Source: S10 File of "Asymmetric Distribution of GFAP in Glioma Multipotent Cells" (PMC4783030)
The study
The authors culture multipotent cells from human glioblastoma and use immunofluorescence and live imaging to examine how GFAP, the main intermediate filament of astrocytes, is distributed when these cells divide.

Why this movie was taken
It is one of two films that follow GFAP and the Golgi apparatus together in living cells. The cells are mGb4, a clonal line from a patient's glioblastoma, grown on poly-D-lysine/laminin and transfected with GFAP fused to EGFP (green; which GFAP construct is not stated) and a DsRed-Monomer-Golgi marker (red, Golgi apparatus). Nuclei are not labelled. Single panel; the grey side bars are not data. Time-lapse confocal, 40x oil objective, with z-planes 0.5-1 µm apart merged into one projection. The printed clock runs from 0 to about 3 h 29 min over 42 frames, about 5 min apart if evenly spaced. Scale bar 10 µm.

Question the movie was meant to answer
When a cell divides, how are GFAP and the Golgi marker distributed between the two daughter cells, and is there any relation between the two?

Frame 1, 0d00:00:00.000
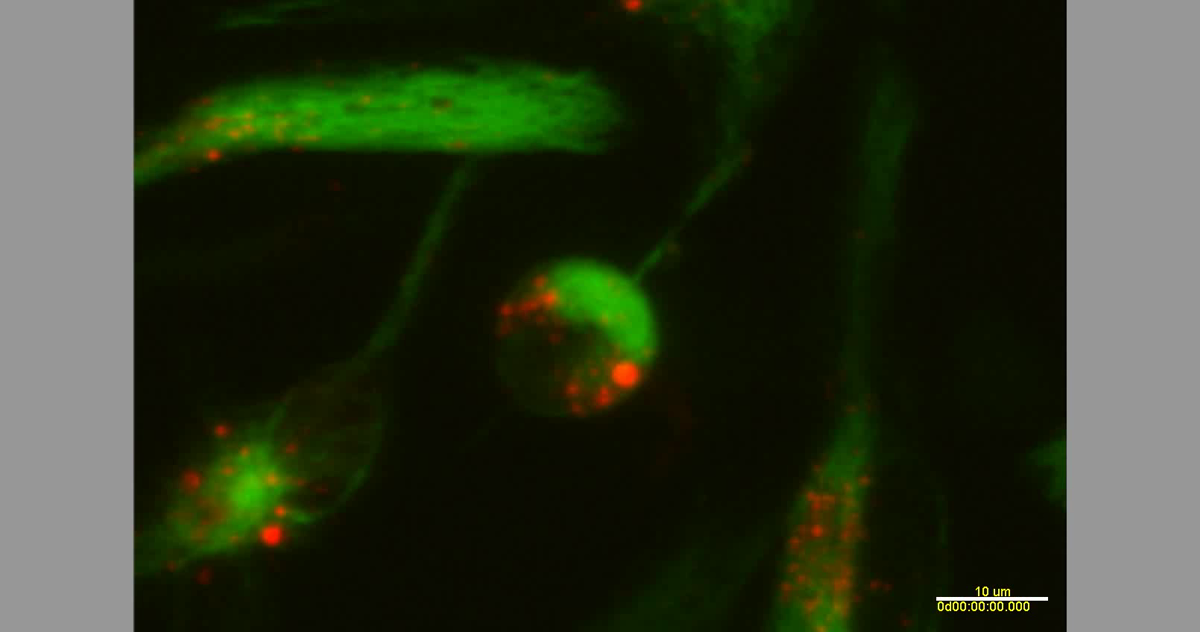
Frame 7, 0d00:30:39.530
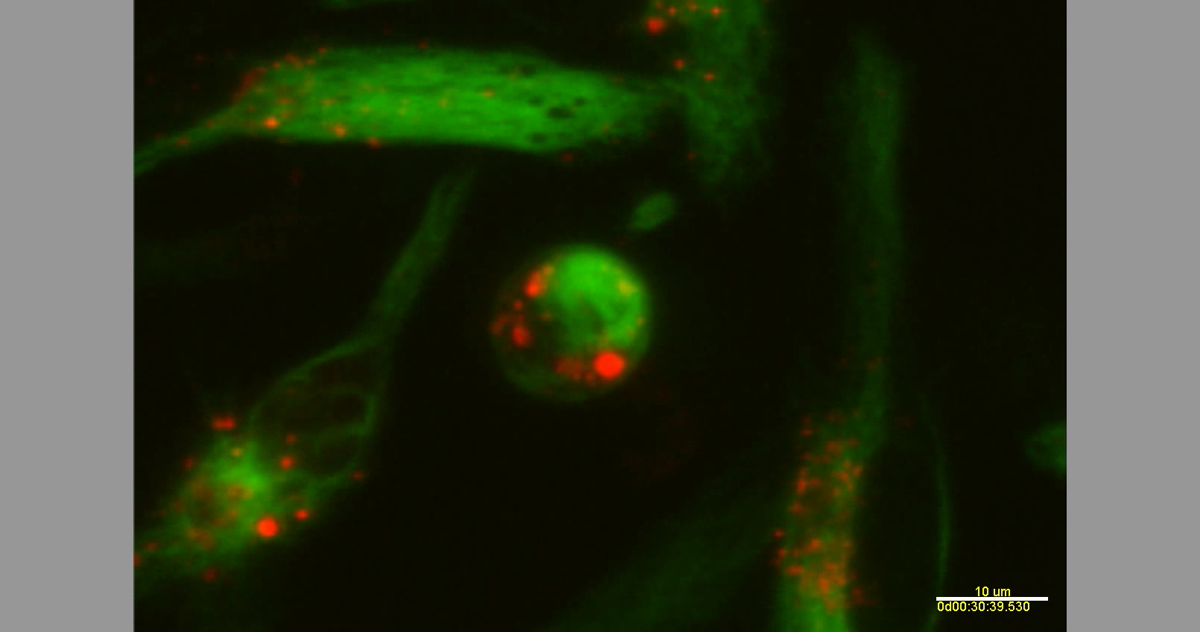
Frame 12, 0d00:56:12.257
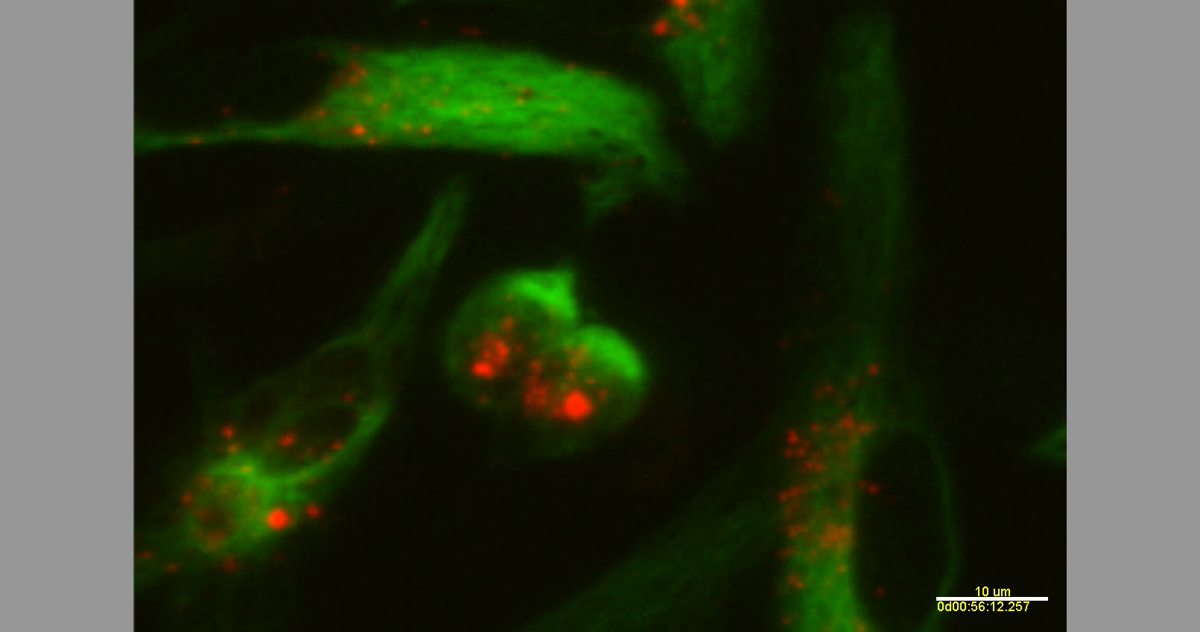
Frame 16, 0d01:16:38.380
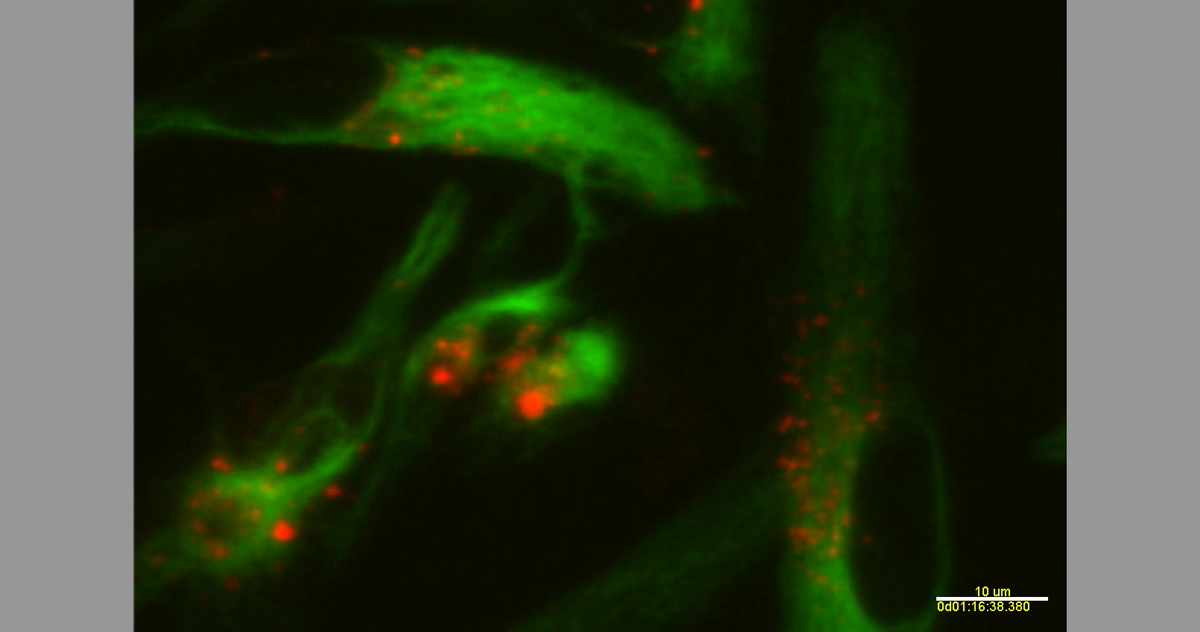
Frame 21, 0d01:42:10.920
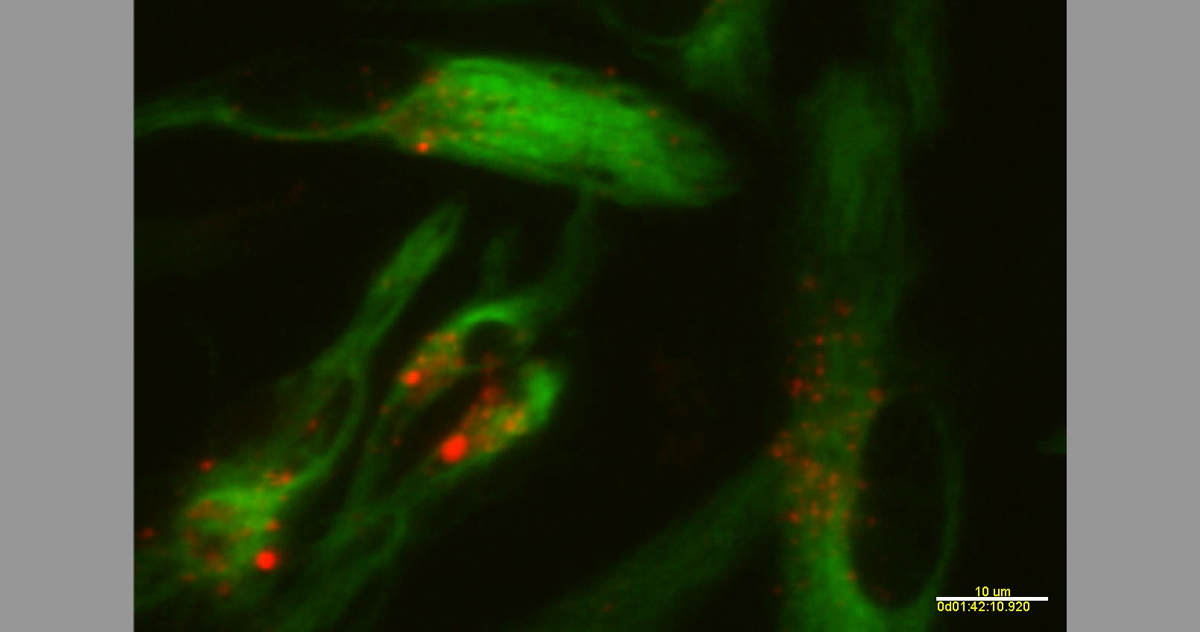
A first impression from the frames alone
The cell divides roughly at right angles to its retained process, and one daughter regrows along that path. Seen: the mother's thin GFAP process leaves from the GFAP-rich side. At 41-46 min the two lobes separate along a line roughly perpendicular to that process, so the cleavage plane nearly contains it. Only the first daughter then sends a GFAP strand toward the bead left in the former process's path, and it respreads first. Later both daughters elongate across the division axis, roughly parallel to each other, to the mother's process and to a neighbouring process. Established: many adherent cells divide along their long axis or retraction fibres, whereas radial glia often divide in a plane containing their basal process, which one daughter can inherit. Inference: this glioblastoma cell may use a radial-glia-like geometry in which one daughter inherits the process track and both recover the mother's axis. The notes describe guidance by the crescent or tether but not this geometry. The mother's interphase shape was not filmed.

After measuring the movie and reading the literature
One tumour cell divides across its thin process
One filmed glioblastoma cell divided almost at right angles to its thin process, but the process had lost its visible GFAP link before division and a daughter's new strand lay 5-6 µm to one side, so inheritance of the process by one daughter is not shown.

The needed tests come first: nothing here labels membrane, DNA or spindle in this film, the interphase mother was not filmed, and only 1 division shows the geometry. Inheritance of the process is therefore untested, and the comparison that could be made went against a general rule: 0 of 5 other films opened show division across a process, and the 2 with a process scorable by eye (S5, S6) divide roughly along it.

The angle in this one cell is real. The thin GFAP process runs at 45-47° and the two lobes separate along 144-147°, 7-12° from a right angle. Both daughters later lie almost parallel at 31-43° in frames 22-28, having been at 20-26° at frame 16.

The rest is weaker. At high gain a very faint second fibre leaves the opposite side at frames 1-2, roughly in line with the first. I infer a bipolar mother whose ends thin in ordinary rounding. The process shortens to an isolated bead by frame 5. Signal between cell and bead stays above neighbouring background at frames 5-7, then falls to about background at frames 8-9. At frames 1-4 the process also touches a neighbour's end, and by frame 12 the bead merges in projection with another cell, so its owner is uncertain.

The strand at 61 min is genuine and nearly parallel to the old process (49°), but 5.7-6.0 µm to one side. Against my reading, the cell pair moved left by about the same amount, drift is unresolved, the upper daughter's spike at frames 10-12 points roughly at the bead, and a faint line may join them at frame 10. A thin tether would explain all of this. S5 also warns against a simple pole rule, as its lower process later appears joined to the further daughter.

The paper reports this cell only as symmetric for GFAP and Golgi. In its printed stills, S9 A row 3 and the EGFP control of Fig 3B have extensions along the division axis. The nearest paper opened, PMC5290330, already shows human neuroepithelial cells retracting a process, dividing with the cleavage plane alongside its axis, and regrowing processes, often elsewhere. What remains new is one example in a cultured glioblastoma cell.

I judge ordinary rounding, off-axis division and respreading the best explanation (about 0.6), tether inheritance possible (about 0.15 with or without a radial-glia likeness). Interphase-to-respreading films with membrane and spindle labels, in many cells, would decide.

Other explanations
1. One daughter inherits a surviving membrane tether in a radial-glia-like division (about 0.15). For: cleavage plane nearly contains the process; one strand from one daughter; spike and weak gap signal. Against: fibres on both sides; no clear GFAP link at frames 8-9; strand off the old line; S5 and S6 divide along the process; no membrane, spindle or fate label.
2. The process or bead belongs partly or wholly to an upper neighbour (about 0.15). For: continuous with the neighbour's feathery end at frames 1-4; the bead merges in projection with the large upper cell by frame 12. Against: reaches the mother's GFAP-rich edge at frames 1-2. The projection cannot decide.
3. Contact guidance by neighbours aligns the daughters. For: similar direction of the neighbouring process. Not separable from shape memory; can coexist with the best explanation.
4. Artefact: drift or projection creates the angle (under 0.05); drift may contribute to the strand's offset. Whole-cell rotation between frames 4 and 9 cannot be excluded.

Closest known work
Nearest paper opened: PMC5290330 (passages read). Human neuroepithelial cells retract the basal process in mitosis (40/40), with 36/38 cleavage planes perpendicular to the apical surface, and both daughters regrow a process, often at a position distinct from the original; radial glia retain the fibre. Same: loss of the process around mitosis, cleavage plane alongside it, regrowth. Differs: tissue with apical-basal polarity, not isolated tumour cells. What is left as new: only the description of 1 such division in a GFAP-labelled glioblastoma cell in culture.
PMC7619237 (passages read): elongated cells may keep their processes through mitosis; cells rounded on adhesive micropatterns align the spindle perpendicular to the pattern, so perpendicular division is itself known there. Not glioma.
PMC7521479 and PMC4910015 (abstracts only): the spindle usually aligns with the interphase axis or the cellular edge retraction.
No paper on this geometry in glioblastoma was found in 7 searches; the last was largely off-topic, so absence is weak evidence.

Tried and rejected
Area segmentation of the process merged with a neighbour at frame 1 and returned nothing at frames 2-4; a ridge fit replaced it. The first drift test gave zero shift but its patch may be pinned by the scale-bar overlay; three other patches gave conflicting shifts because the structures move, so drift is unresolved. The frame-12 'strand' fit in a check jumps between structures and was not used. Chromosome segmentation in S4 found no objects at frames 4-5. The axis of the near-round cell before frame 9 was not used. The idea that the daughter nearest the process always keeps it was dropped: in S5 the lower process later appears joined to the upper, further daughter (frames 56-82).

